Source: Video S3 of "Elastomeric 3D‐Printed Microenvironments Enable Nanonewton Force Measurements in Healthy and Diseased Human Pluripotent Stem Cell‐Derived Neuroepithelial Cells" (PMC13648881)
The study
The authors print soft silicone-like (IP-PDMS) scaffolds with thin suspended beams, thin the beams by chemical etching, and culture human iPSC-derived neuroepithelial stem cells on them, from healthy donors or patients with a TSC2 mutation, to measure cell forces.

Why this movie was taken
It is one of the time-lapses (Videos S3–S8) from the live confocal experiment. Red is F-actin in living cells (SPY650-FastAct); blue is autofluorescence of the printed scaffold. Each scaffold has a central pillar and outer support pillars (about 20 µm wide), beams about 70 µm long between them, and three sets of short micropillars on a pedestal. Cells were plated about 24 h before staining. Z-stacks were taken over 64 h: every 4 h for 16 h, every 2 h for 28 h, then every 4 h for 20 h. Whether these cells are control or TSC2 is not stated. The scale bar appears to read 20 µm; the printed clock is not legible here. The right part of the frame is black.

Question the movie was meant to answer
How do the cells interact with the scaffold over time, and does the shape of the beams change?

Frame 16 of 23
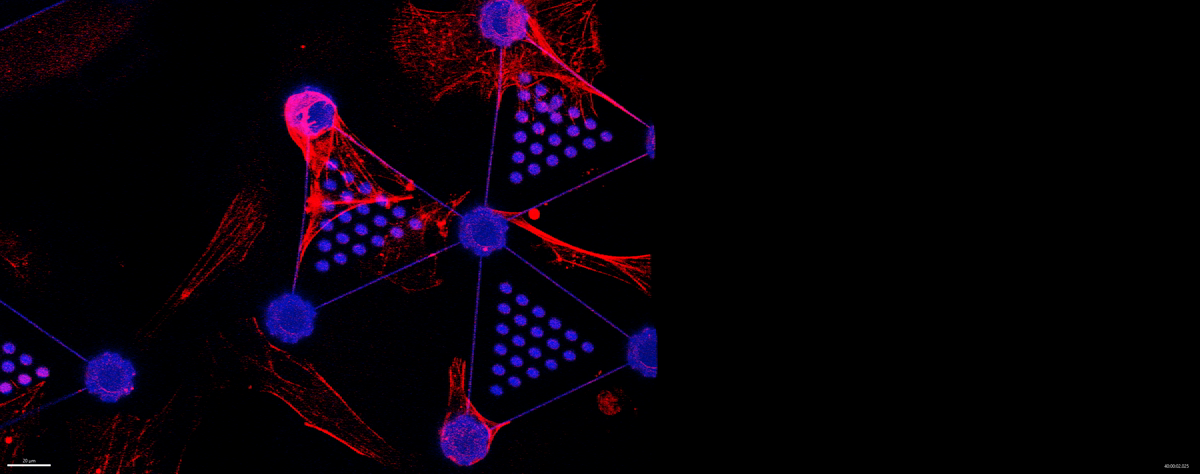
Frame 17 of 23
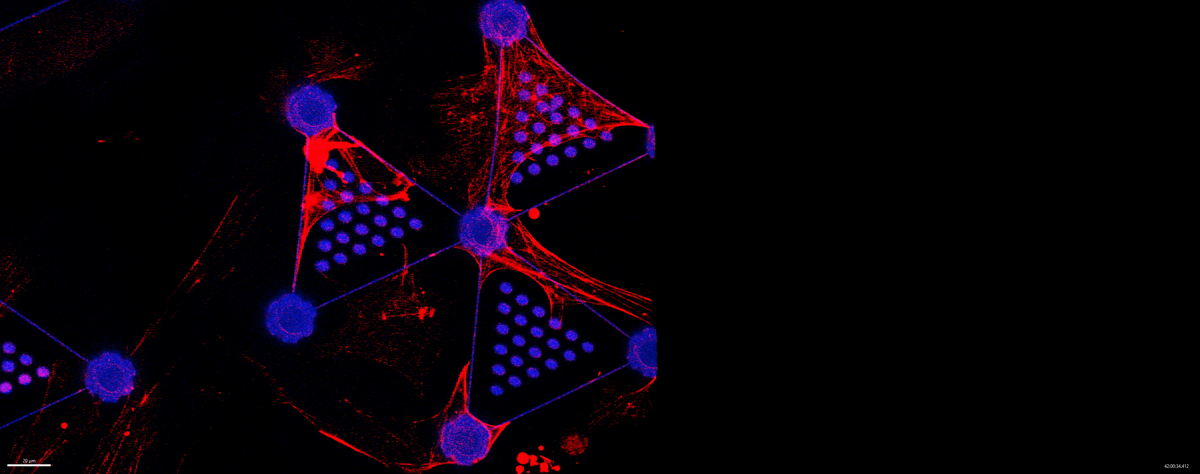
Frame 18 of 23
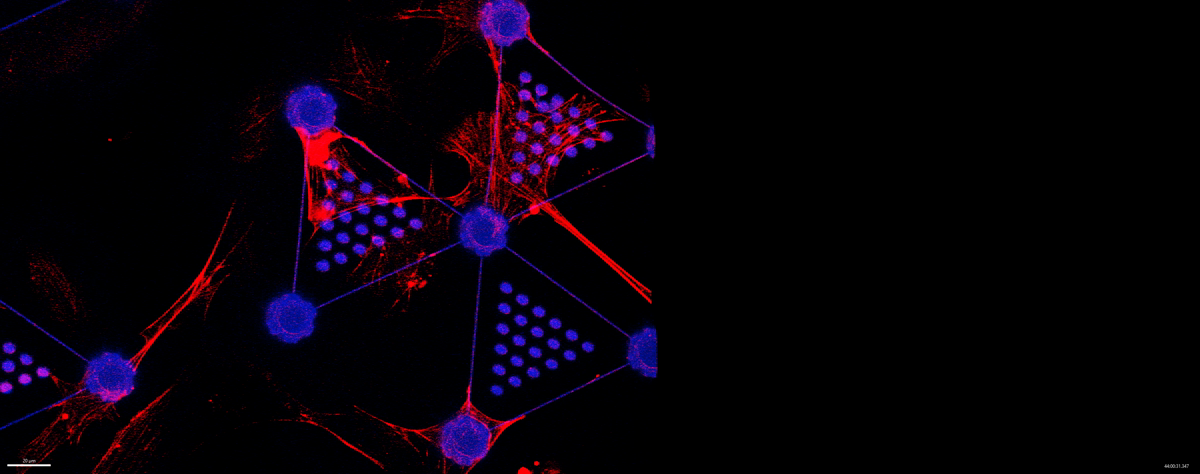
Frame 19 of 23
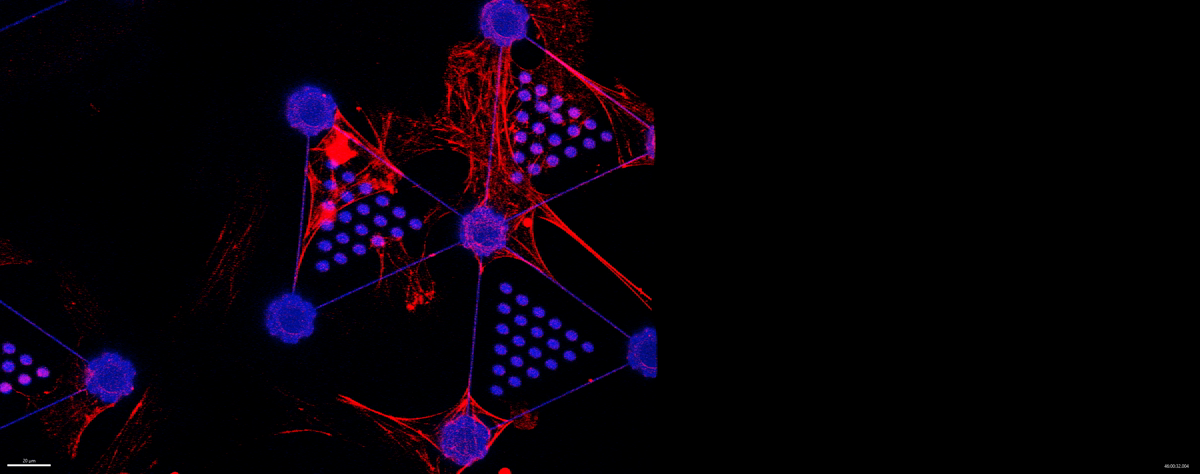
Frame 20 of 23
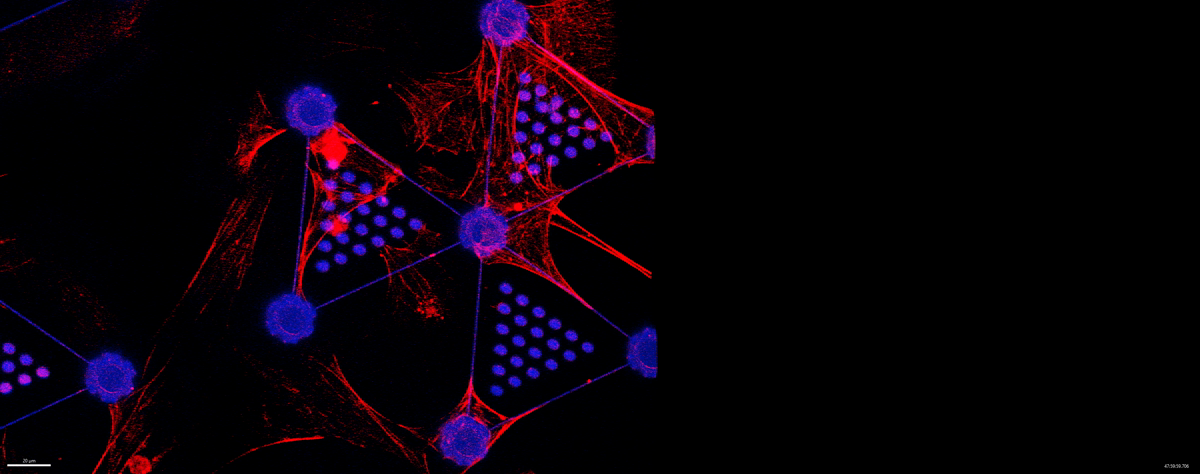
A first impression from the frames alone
Two actin-rich bodies in one sheet move steadily apart while the sheet's edges keep reversing. Seen: from frame 17 two bright bodies lie close together in the sheet. In each later frame the gap is equal or larger, until one sits near the right beam and the other near the lower pillar. By eye, using the stated beam length, the gap grows from roughly 20 µm to over 50 µm. Established: daughters or colliding cells can separate persistently, and actin-rich bodies can be thick cell bodies. Inference: these may be two cell bodies separating inside what looks like one sheet, either daughters or neighbours repelling each other. Their separation is directional, while the footholds come and go. The notes treated the bodies as recurring, of unknown identity, and did not track them as a pair.

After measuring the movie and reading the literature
Two neighbouring cell bodies part on suspended beams
In one patch of cells stretched between tiny beams, two bright actin-rich bodies end up further apart, but one was already there before the other appeared beside a pillar, and they do not look like a pair pushing each other away.

What is missing comes first. There is one pair in one field, with no nuclear or membrane label, no z-stack and no independent repeat: all five other movies opened show the same field. Cause and cell identity are therefore untested.

The reader's main measurement holds in the top view. The gap between the two bodies goes from 22 to 52 µm over frames 17-23 and rises in 6 of 6 steps, with drift of 2 px or less. It is weaker than it looks. In one oblique view the projected gap dips after frame 20, and in the other the second body is lost in the last two frames. The last step may be a swap, because frame 22 already has a second spot where the body is scored in frame 23. Without it, the rise is 22 to 41 µm. Random steps of the same lengths give a non-decreasing gap in 3-13% of runs, depending on tolerance and on whether that step is kept.

The contrast with 'reversing' edges mostly fails. My first edge measurement used the wrong side of the left beam. The corrected one shows the left edge mostly advancing towards the lower pillar, with a dip at frame 18 and a small one at 21, and the right edge mostly retreating, with one reversal. The lower body travels in the direction in which its sheet edge advances.

The history changes the meaning. In frame 16 there is no pair: a spread actin cap covers the outer pillar. In frame 17 the cap is gone and a compact saturated body sits below it, also in both oblique views. The granular body can be linked back to frame 13. Daughters born as the pair appears are thus unlikely. The separation is not mutual: the compact body moves clearly outward in 1 of 6 steps and follows the other in the last two.

I favour, at about 65%, two neighbouring cell bodies already distinct, one compacting off the pillar and the other moving down the beam. That the cap became the compact body is inferred: summed signal fell by 31%, and saturation leaves this test inconclusive. An earlier division at frames 11-13 stays possible at about 10%.

The source paper describes migration and detachment but tracks no bodies in what I read or in the supplementary pages viewed; its main figures could not be opened. The nearest known result is actin-rich rounding on adhesion loss (PMC10165398). What remains is one unlabelled example. Its use is a caution: what looks like one spanning cell may be two. A nuclear label and 5-10 min imaging would decide.

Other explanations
Daughters of a division at frame 16-17: about 5%. Against: B precedes A by at least four frames if the backward link holds; A and B differ in size and texture (448-560 against 43-77 saturated px).
Daughters of an earlier division: about 10%. For: a large round saturated body in frames 11-12 (250, 365 px) is replaced in frame 13 by B, as in mitotic rounding. Against: no second daughter resolved; the cap was already on the pillar beside the round body in frame 11; and being round in two frames is long against a mean 37 min from process retraction to cytokinesis (PMC5290330). Saturation makes this test inconclusive.
Contact repulsion: about 10%. For: the top-view gap rises in 6 of 6 steps. Against: A goes clearly outward in 1 of 6 steps and towards B in the last two; no contact is visible.
Identity swap, debris or a clump for the track as a whole: about 10%; for the last step alone, roughly even.

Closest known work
Nearest: PMC10165398 (opened). Interphase HeLa cells that partly lose adhesion round up with more cortical actin and leave retraction fibres. Same: spread to compact actin-rich body with strands. Differs: enzyme-induced, flat substrate, minutes. Left as new here: one unlabelled example on suspended beams with a neighbour leaving.
PMC5290330 (opened): human neuroepithelial cells retract, round and divide, daughters regrow processes independently; lineage seen, in tissue and organoids.
PMC4552721 (opened): neural crest cells separate after contact by repolarising protrusions; contacts visible, quantified.
PMC12557527 (opened): cells spread and migrate on two-photon-printed suspended fibres; no separating pair in the passages read.
PMC13648881 (source, opened): migration and detachment on these beams; no pair tracked.
PMC5988567 and PMC7614879: search abstracts only.

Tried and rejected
Drift as cause: rejected, 2 px or less against a 70 px change. Projection effect: not excluded; the oblique gap dips after frame 20 and no 3D gap could be measured. Birth of both bodies at frame 16-17: disfavoured by B's earlier presence. Mutual repulsion: not supported by the axis decomposition. Division at frames 11-13: examined at lower gain, inconclusive because saturated. Conservation of actin signal from cap to A: inconclusive, total falls 31% with saturation. First edge measure: sampled the wrong side of the left beam, withdrawn and replaced by a check.

